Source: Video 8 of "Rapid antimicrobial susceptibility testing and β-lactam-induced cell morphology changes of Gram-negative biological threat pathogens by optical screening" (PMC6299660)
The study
The authors incubate Yersinia pestis, Burkholderia mallei and Burkholderia pseudomallei in broth with or without antibiotics at 35 °C in multiwell plates, and image the wells repeatedly with an automated optical screening instrument (oCelloScope) to follow growth and cell appearance.

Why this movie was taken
It follows wild-type B. pseudomallei 1651, a human isolate classed as resistant to amoxicillin-clavulanic acid by conventional broth microdilution (MIC 64/32 µg/ml), in broth containing 16/8 µg/ml of this drug, two-fold above the susceptibility breakpoint. Right: unstained greyscale image of the well; no fluorescent marker. Left: the instrument's plot for well A6 of the normalized SESA value, a measure of total bacterial surface area detected by contrast against the background, against elapsed time (hh:mm). There are 74 frames; the plot runs from 00:00 to about 12 h 10 min, so about 10 min per frame (read from the plot; the methods state readings every 20 min). No scale bar is shown.

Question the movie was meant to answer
How do the amount and appearance of bacteria of this strain change, if at all, over time in the presence of this drug?

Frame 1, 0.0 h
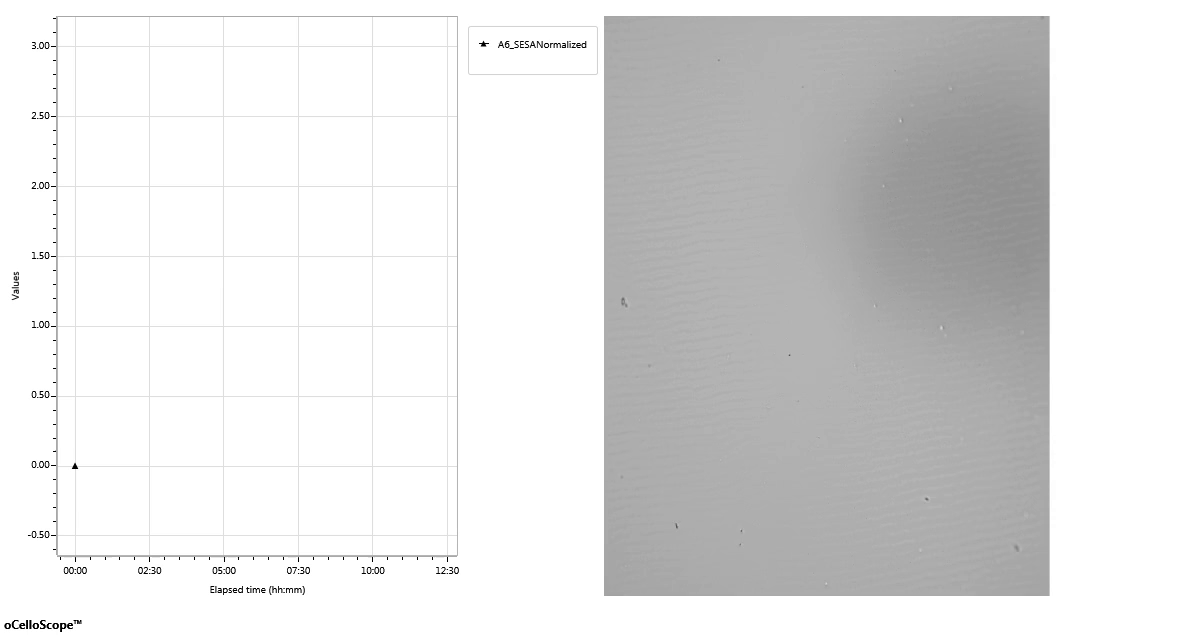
The system is a small broth culture of *Burkholderia pseudomallei*, a motile Gram-negative rod, held at 35 °C with amoxicillin-clavulanic acid. Each rod grows by inserting new peptidoglycan into its wall and divides by building a septum, using penicillin-binding proteins (PBPs) that amoxicillin acylates and blocks. From other work, this species carries a chromosomal β-lactamase, PenA, which hydrolyses amoxicillin; clavulanate normally inactivates PenA and so protects the drug. Strain 1651 has an MIC four-fold above the amoxicillin concentration here, so its cells probably keep enough PBP activity to grow, perhaps through altered or abundant PenA, or through reduced entry or efflux; the movie cannot tell these apart. The test is whether biomass rises, and whether the cells keep dividing as short rods or elongate into filaments, as Gram-negative bacteria often do when septal PBP3 is blocked.

At the start, the population is too sparse to register as growth: normalized SESA sits at 0, its baseline, and the unstained well is nearly empty. The few scattered specks could be cells, small clumps or debris, and no filaments or microcolonies can be recognised. A zero here does not mean the well lacks bacteria, and the drug's effect cannot yet be judged.

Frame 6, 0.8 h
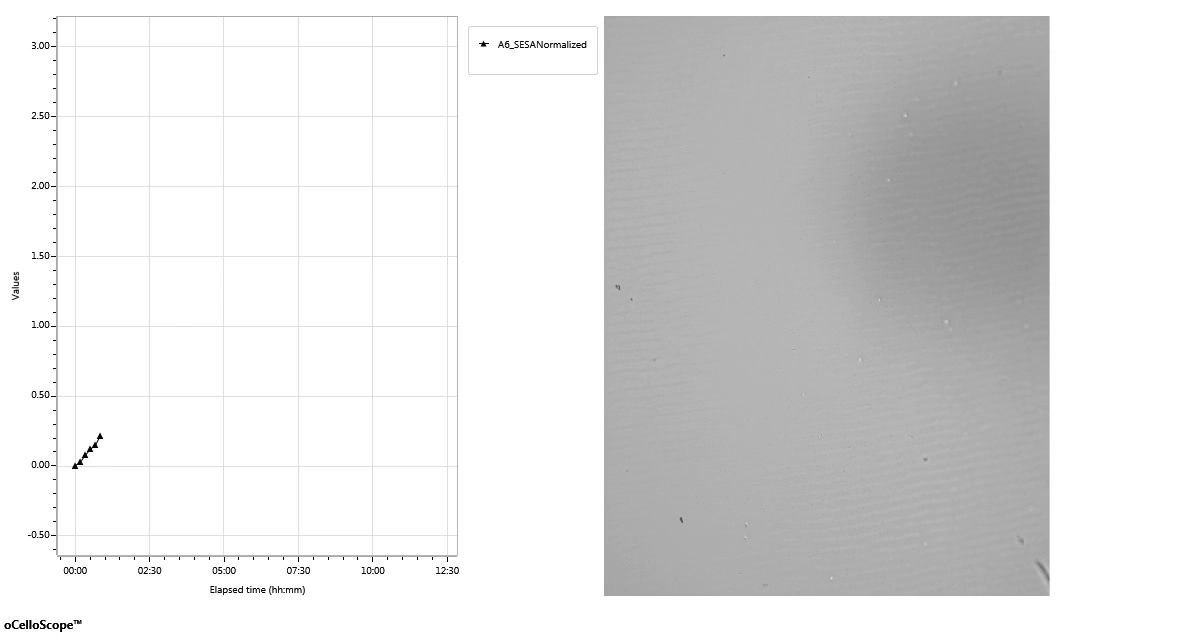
The bacteria are probably coming into view faster than they multiply. Over 50 min normalized SESA climbs almost steadily from 0 to about 0.2, and in the sharply focused strip of the well faint dark grains, probably single rods, rise from about 1 to 8 per unit area. That would need a doubling every 20 min or less, which is fast for this species in a β-lactam, so cells sinking into the imaged layer, and faint detail lost in the soft first frame, probably account for much of it. In the same study's untreated well of this strain the grains appear at a similar pace and SESA reaches about 0.35, so the early rise needs no drug effect. The grains stay compact, so amoxicillin is not yet visibly lengthening the cells.

The few larger specks do not multiply and are most likely debris. The curved strand entering at the well image's corner from about 0.5 h is far too large and sudden to be a growing filament, and SESA was rising before it arrived.

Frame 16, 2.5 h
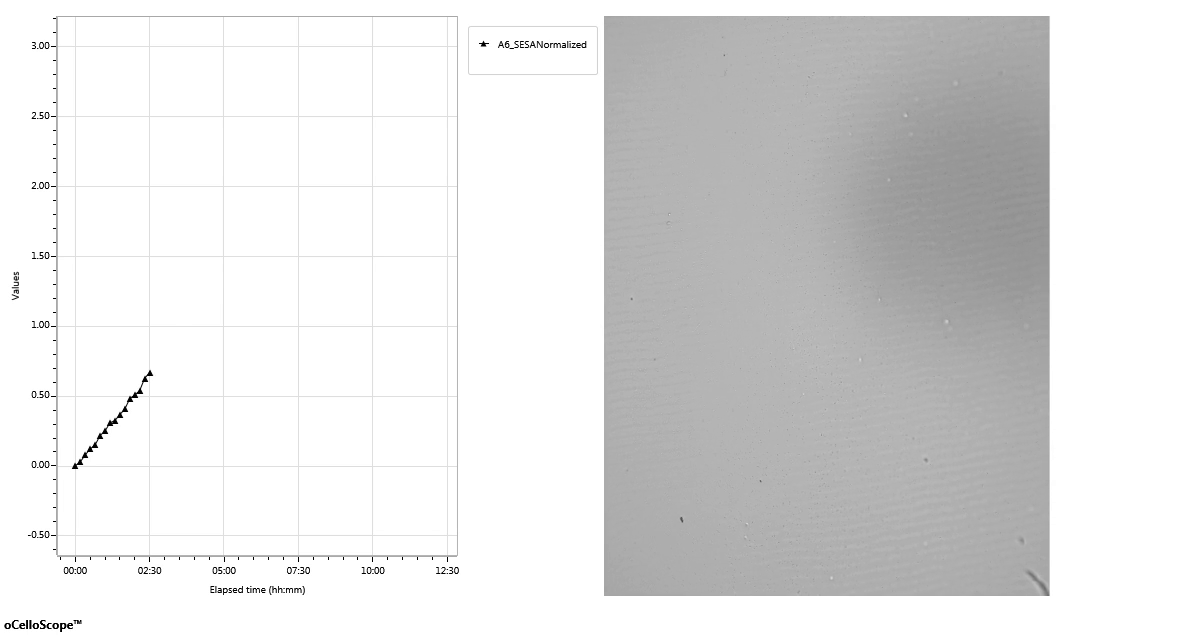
The population is now visibly multiplying in the drug. In the well-focused strip the fine dark grains become about six times more numerous between 0.8 and 2.5 h, while normalized SESA climbs from about 0.2 to 0.67, at roughly 0.27 per hour. Cells therefore keep enough PBP activity to build wall and divide at 16/8 µg/ml, and any lysis is outweighed by growth, although continued settling probably adds to the count.

Most grains are still compact, about the size of those in the same study's untreated well, so these are probably single short rods. Septal PBP3 is not yet blocked strongly enough to leave long cells, or too few generations have passed for the block to show.

The line does not steepen, as exponential growth would on a linear scale. Grains multiply much more than the SESA value does, which favours a logarithmic normalization, in which a straight line means a constant growth rate.

One larger speck drifts out of the field by 1.7 h while SESA keeps rising, so that particle is not driving the increase.

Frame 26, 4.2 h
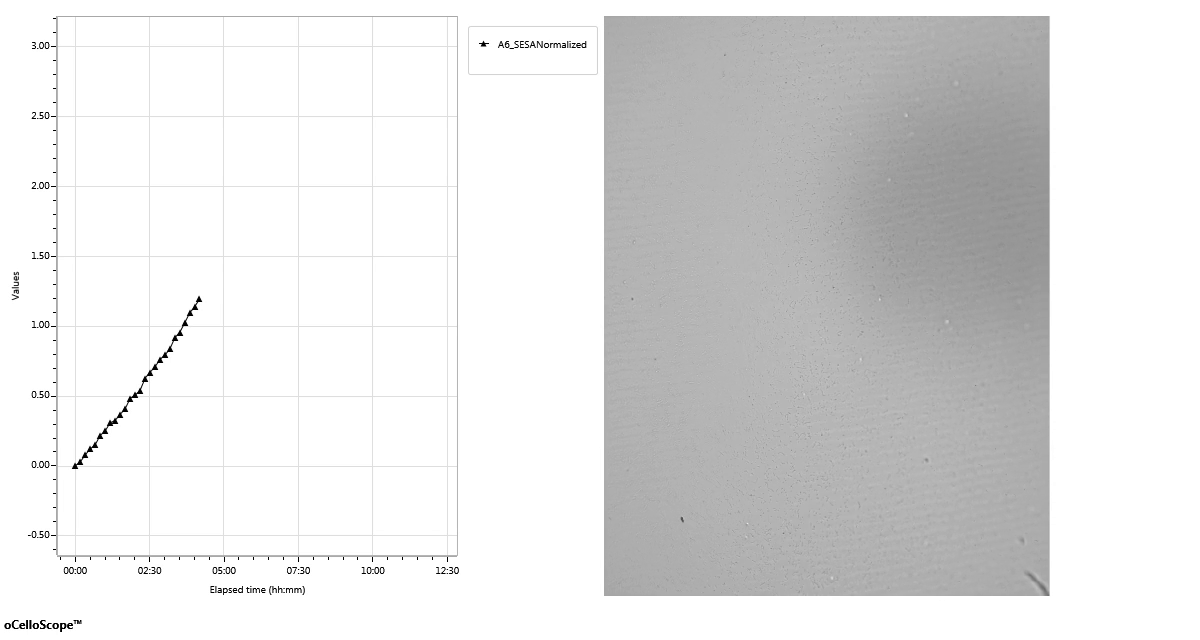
The cells keep multiplying, and some are now becoming longer than normal rods. By 4.2 h the grains are about two and a half times denser than at 2.5 h, and in the focused strip many have turned from dots into short, often bent rods, with a few thread-like cells several rods long. Cells in the same study's untreated well are still compact dots at this time. The likely cause is amoxicillin partly blocking septal PBP3, so that side-wall growth continues while some divisions are delayed. Two rods lying end to end could mimic a few of these threads. In other work on this strain at the same drug dose, about 20 of 100 cells were at least 15 µm long at 4 h and most stayed at 5 µm or less (PMC7364477), which fits this mixture.

Normalized SESA goes from 0.67 to about 1.20, and its slope rises from roughly 0.27 to about 0.35 per hour after 3.2 h, with no dip. Elongation adds surface without adding cells, so SESA now overstates the gain in cell number.

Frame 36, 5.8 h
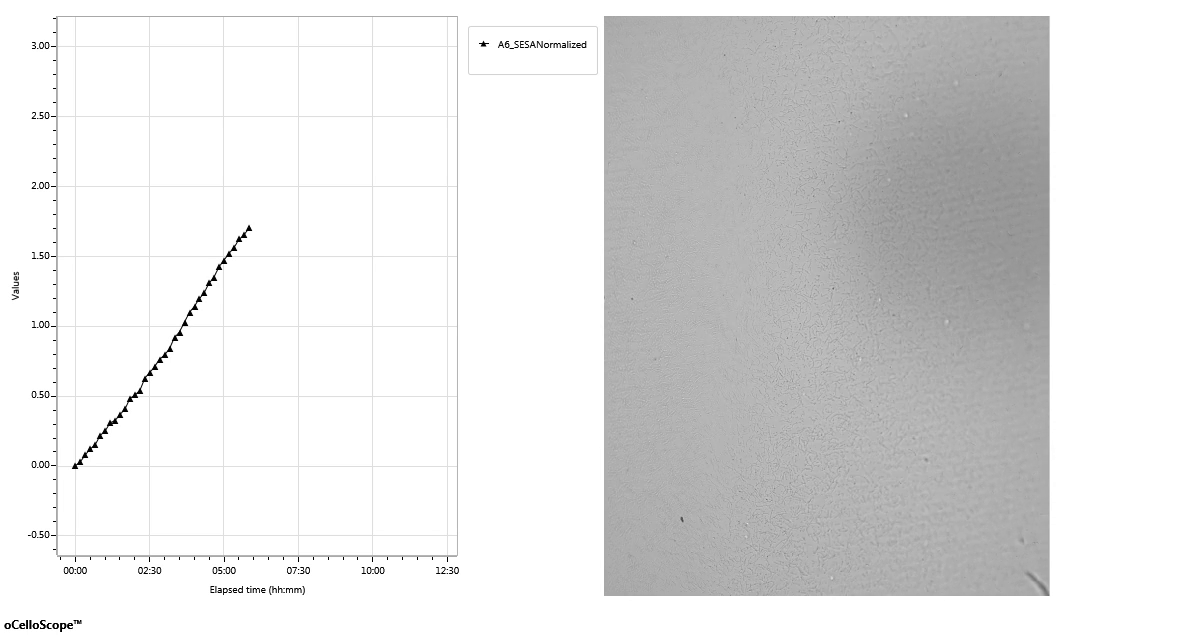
The bacteria are growing as filaments. Between about 4.5 and 5.8 h the short rods in the focused strip give way to curved threads that cross into an open mesh. Typical early rods were about 3 units long; by 5.8 h nearly 30% of traced cells are at least 8, and the longest threads exceed 20, though crossings inflate the top values. In the same study's untreated well about 4% are that long at the same time, and about 14% even when that well becomes equally crowded, so crowding alone does not explain the threads. Cells are adding side wall while failing to finish or separate their divisions, as expected when amoxicillin partly blocks septal PBP3. Chains of divided but unseparated cells would look the same here.

Growth still outweighs any lysis. Normalized SESA rises from about 1.20 to 1.70 without a dip, its slope easing from about 0.33 to 0.28 per hour. In the untreated well it is only 1.38, but that does not mean faster multiplication, because lengthening cells raise detected surface too. Resistance at this dose therefore means surviving and growing with an altered shape, not ignoring the drug.

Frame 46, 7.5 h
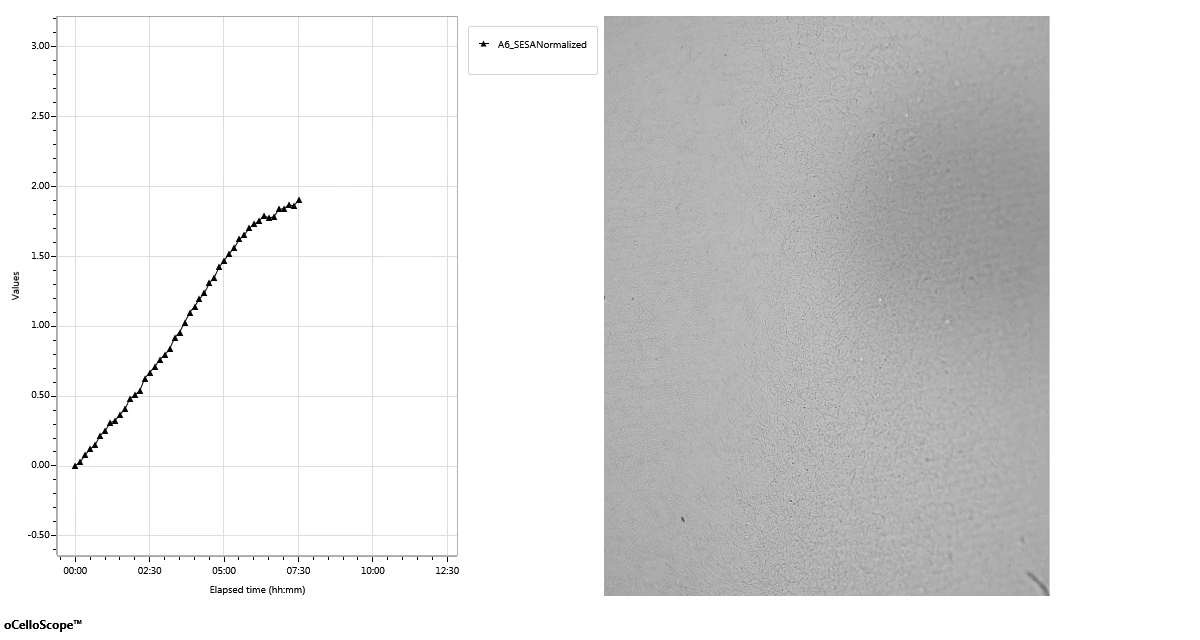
The filament mesh thickens while the measured gain slows sharply. Normalized SESA goes from 1.70 to about 1.90, at roughly 0.12 per hour, less than half the previous rate. Most of the bend comes by 6.4 h, followed by a brief flat stretch near 1.78 that is too small to count as a loss of cells. In the focused strip threads now overlap almost everywhere and no area clears, so widespread lysis is unlikely.

Overlap is one good reason for the bend, since crossing threads add little new detectable area. The untreated well of this strain bends at a similar value, near 1.8, but later, at about 8 h. A slower drug-treated population is the other. The untreated broth is already becoming cloudier, while light through this well has not changed measurably, so simple exhaustion of nutrients or oxygen is less likely. PenA may be lowering the amoxicillin, but cells are still threads, so division has not visibly recovered.

A few compact, dark round bodies appear among the threads. They may be swollen cells with weakened walls, or cells seen end-on.

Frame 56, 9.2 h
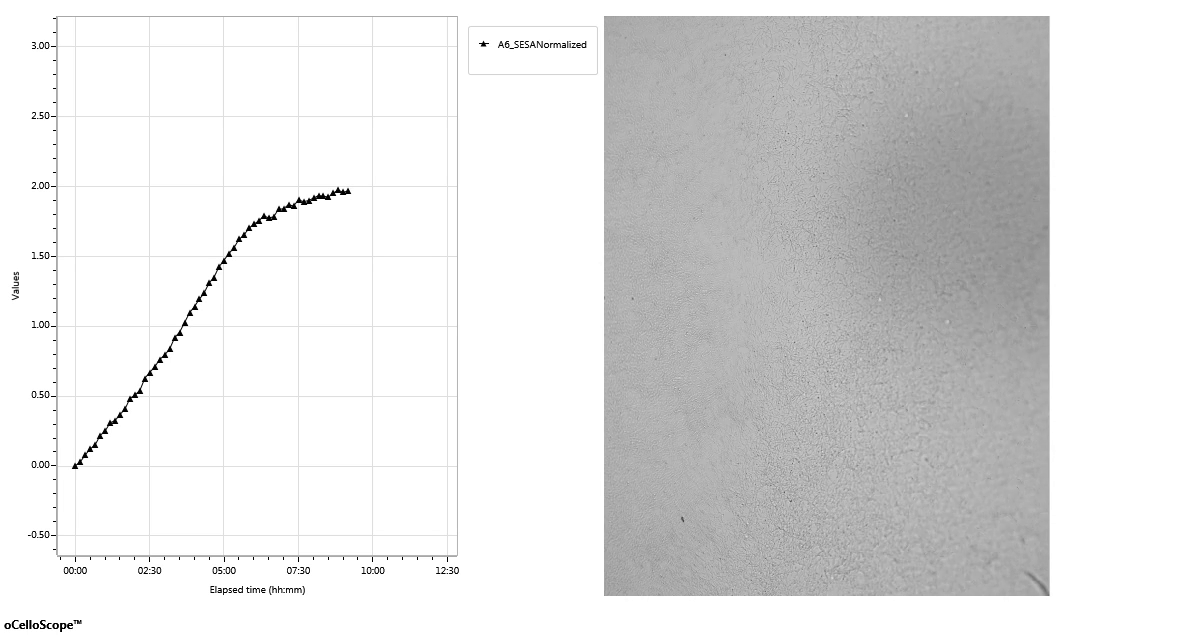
The filamentous population is levelling off on the SESA scale without collapsing. SESA creeps from about 1.90 to 1.97, roughly 0.04 per hour, a third of the previous rate, and its small dips are only point-to-point scatter. Threads still cross throughout the focused strip, and nothing clears, so lysis is not large enough to outweigh growth.

The levelling is weak evidence for a dense stationary culture. The broth transmits as much light as at 5.8 h, whereas the untreated well of the same strain has dimmed by about 7% over the same period even though its SESA is lower. The treated well therefore probably holds less total biomass, with filaments crowding the imaged layer and nearly saturating the surface measure. Slower growth under the drug would also flatten the curve.

Dark round bodies become more frequent among the threads, to roughly three times their number at 7.5 h. In the same study's susceptible strain at this dose, filaments develop similar round, dark bodies as its SESA falls, so wall-weakened spheroplasts are a likely reading, but here they stay a small minority. Small pale gaps and faint mottling also appear in the mesh, probably as threads tangle or lie unevenly.

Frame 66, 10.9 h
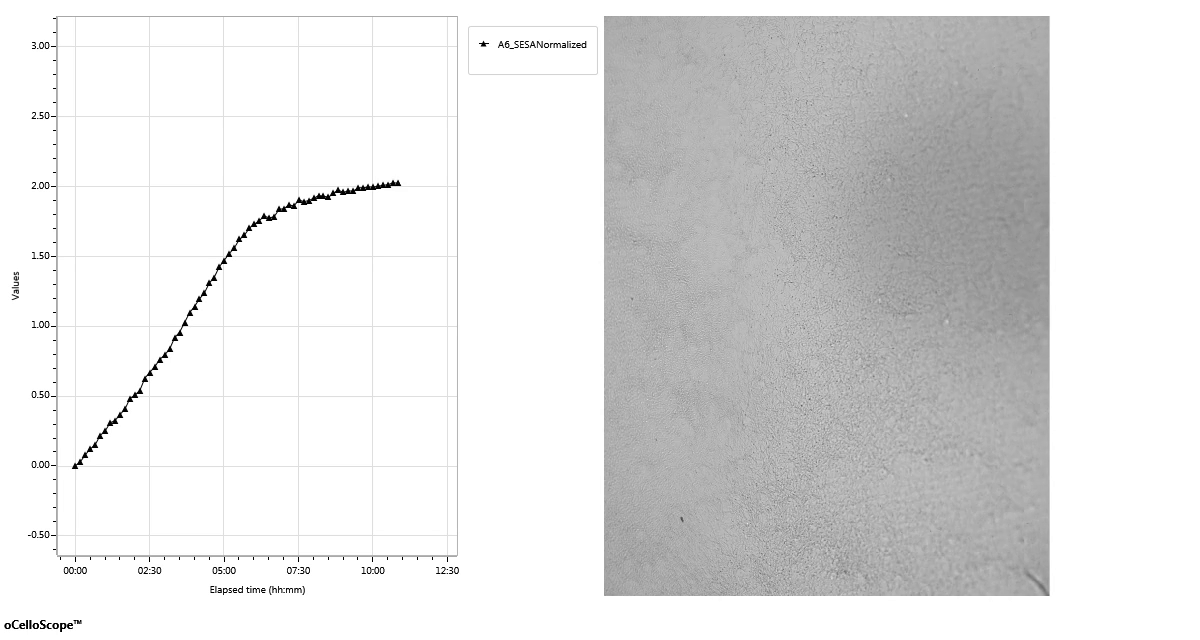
The tangled filaments persist in the drug, and detected surface still edges up. Normalized SESA goes from about 1.97 to 2.03, roughly 0.035 per hour, barely slower than before, with no drop that would suggest mass lysis. A nearly saturated measure would creep like this, and so would slow residual growth. Light through the well is almost unchanged, while the untreated well keeps darkening, so little biomass is being added here by comparison.

The mesh becomes patchier, with darker, grainier tangles between paler openings. From one reading to the next individual threads change places, but the patches partly hold their position and become steadier. That suggests a loose network of entangled cells at the bottom of the well. *B. pseudomallei* forms biofilms in other work, but nothing here shows the matrix that would identify one. Rearrangement could itself nudge SESA upward.

Round dark bodies are again more numerous among the threads, though crowding makes crossings harder to exclude. Some cells are probably losing their rod shape, while most of the population survives.

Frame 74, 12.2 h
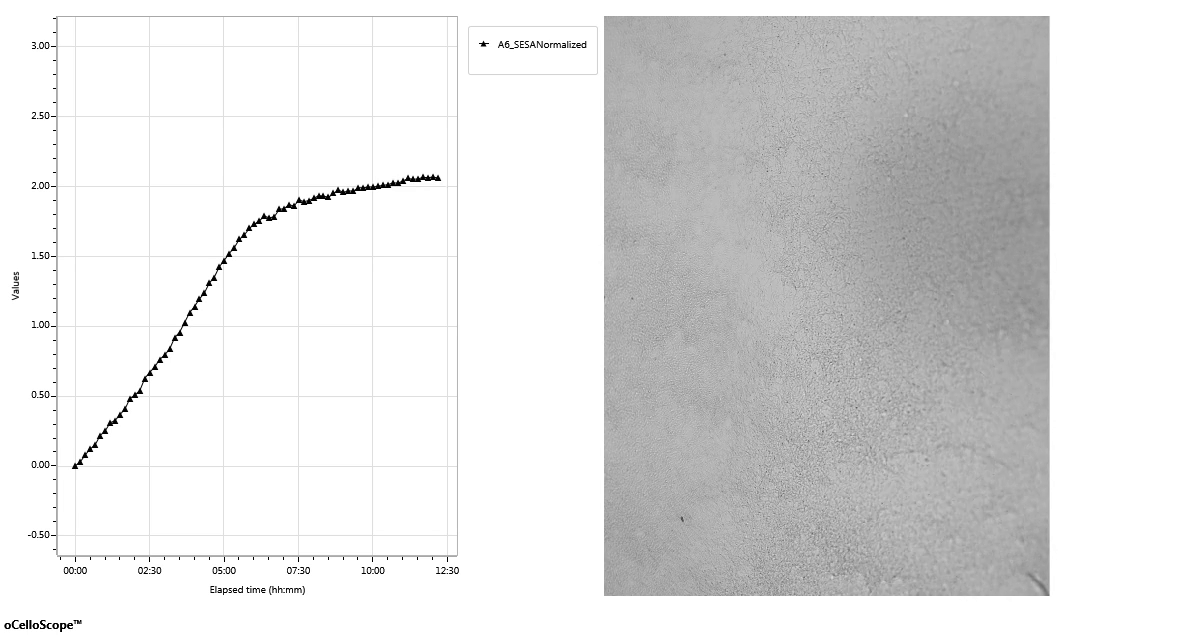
The population ends on a plateau in the drug, still visibly abnormal in shape. Normalized SESA rises from about 2.03 to 2.06 by roughly 11.2 h, then stays flat within scatter for the last hour. The mesh does not clear, so there is no mass lysis. A stationary phase like that of an unstressed culture is not established: the untreated well reaches nearly the same SESA, about 2.0, but transmits about 16% less light than at 4.2 h, against about 1% less here. Total growth was therefore probably well below normal, unless settled tangles simply shade the well less.

Threads remain recognisable, though the texture is grainier, perhaps with shorter cells among them, and dark round bodies are scattered through it. In other work this strain returns to normal-looking rods in stationary phase below the MIC (PMC7364477); a full return is not visible within 12 h.

The patches shift in outline but partly keep their places, as expected of loosely entangled cells.

Over 12 h, strain 1651 grew at 16/8 µg/ml, consistent with its resistant classification, but mostly by way of filaments. PBP3-dependent division was apparently impaired enough to change cell shape and too little to stop growth. The movie does not show the resistance mechanism.

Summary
*B. pseudomallei* rods grow by building peptidoglycan with PBPs, which amoxicillin blocks; clavulanate is meant to stop the PenA β-lactamase from destroying the amoxicillin. Strain 1651, which has mutations in and upstream of *penA* (PMC7364477), grew through this combination but changed shape. Compact grains, probably single rods, became numerous by 2.5 h (SESA 0.67). By 4.2 h (1.20) many were short, bent rods with a few threads, and by 5.8 h (1.70) curved filaments formed an open mesh, while cells in the same study's untreated well stayed compact. Septal PBP3 was therefore probably partly blocked while side-wall growth continued. SESA then slowed sharply, to 1.97 at 9.2 h, and stopped near 2.06 from about 11.2 h. The mesh never cleared, so there was no mass lysis, but dark round bodies, possibly spheroplasts, became more common among the threads, and the mesh grew patchy as cells tangled. The broth stayed nearly as clear as at the start, unlike the untreated well, so the plateau probably reflects a crowded, nearly saturated imaged layer and slowed growth more than a normal stationary phase.

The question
The movie answers the question well. For amount, bacterial surface rises for about 6 h in 16/8 µg/ml, then levels off without a fall, which agrees with the resistant classification; the frames at 2.5, 5.8 and 9.2 h show this. Part of that surface comes from longer cells, so SESA overstates the gain in cell number. For appearance, compact rods at 2.5 h become bent rods by 4.2 h and a filament mesh by 5.8 h, which is still recognisable, grainier and patchy, at 12.2 h with scattered round bodies. In other work on this strain at this dose about a fifth of cells were filaments at 4 h (PMC7364477). A resistant strain is thus not unaffected by the drug. Absolute lengths cannot be given without a scale.

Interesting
1. Cells that grow in the drug still filament, and a minority may round up late. Partial PBP3 block explains the threads, with weak walls for the round bodies; unseparated chains, and end-on cells or crossings, are alternatives. Confidence is high for the threads and low for the round bodies. Membrane and septum staining at 6 and 12 h, and drug washout, would test this.

2. Treated and untreated wells end near the same SESA (about 2.0), yet light falls by about 16% in the untreated well and about 1% here between 4.2 and 12.2 h. In the study's untreated ATCC 23343 well SESA stays near 2.1 while the broth keeps darkening, so the measure saturates. Biomass in the drug is probably much lower, though settled tangles may shade less. Optical density and viable counts from both wells, after mixing, would decide.

3. SESA rises from the first reading with no lag, almost linearly for nearly 6 h, and the untreated well also starts at once, so settling probably contributes early. In the untreated well grains multiply about 4-fold from 2.5 to 5.8 h while SESA rises by 0.67, close to what a log10 scale predicts. On that reading, 0.3 per hour means surface doubling about hourly, by elongation and division together. Viable counts every 30 min and a cell-free well would test this.

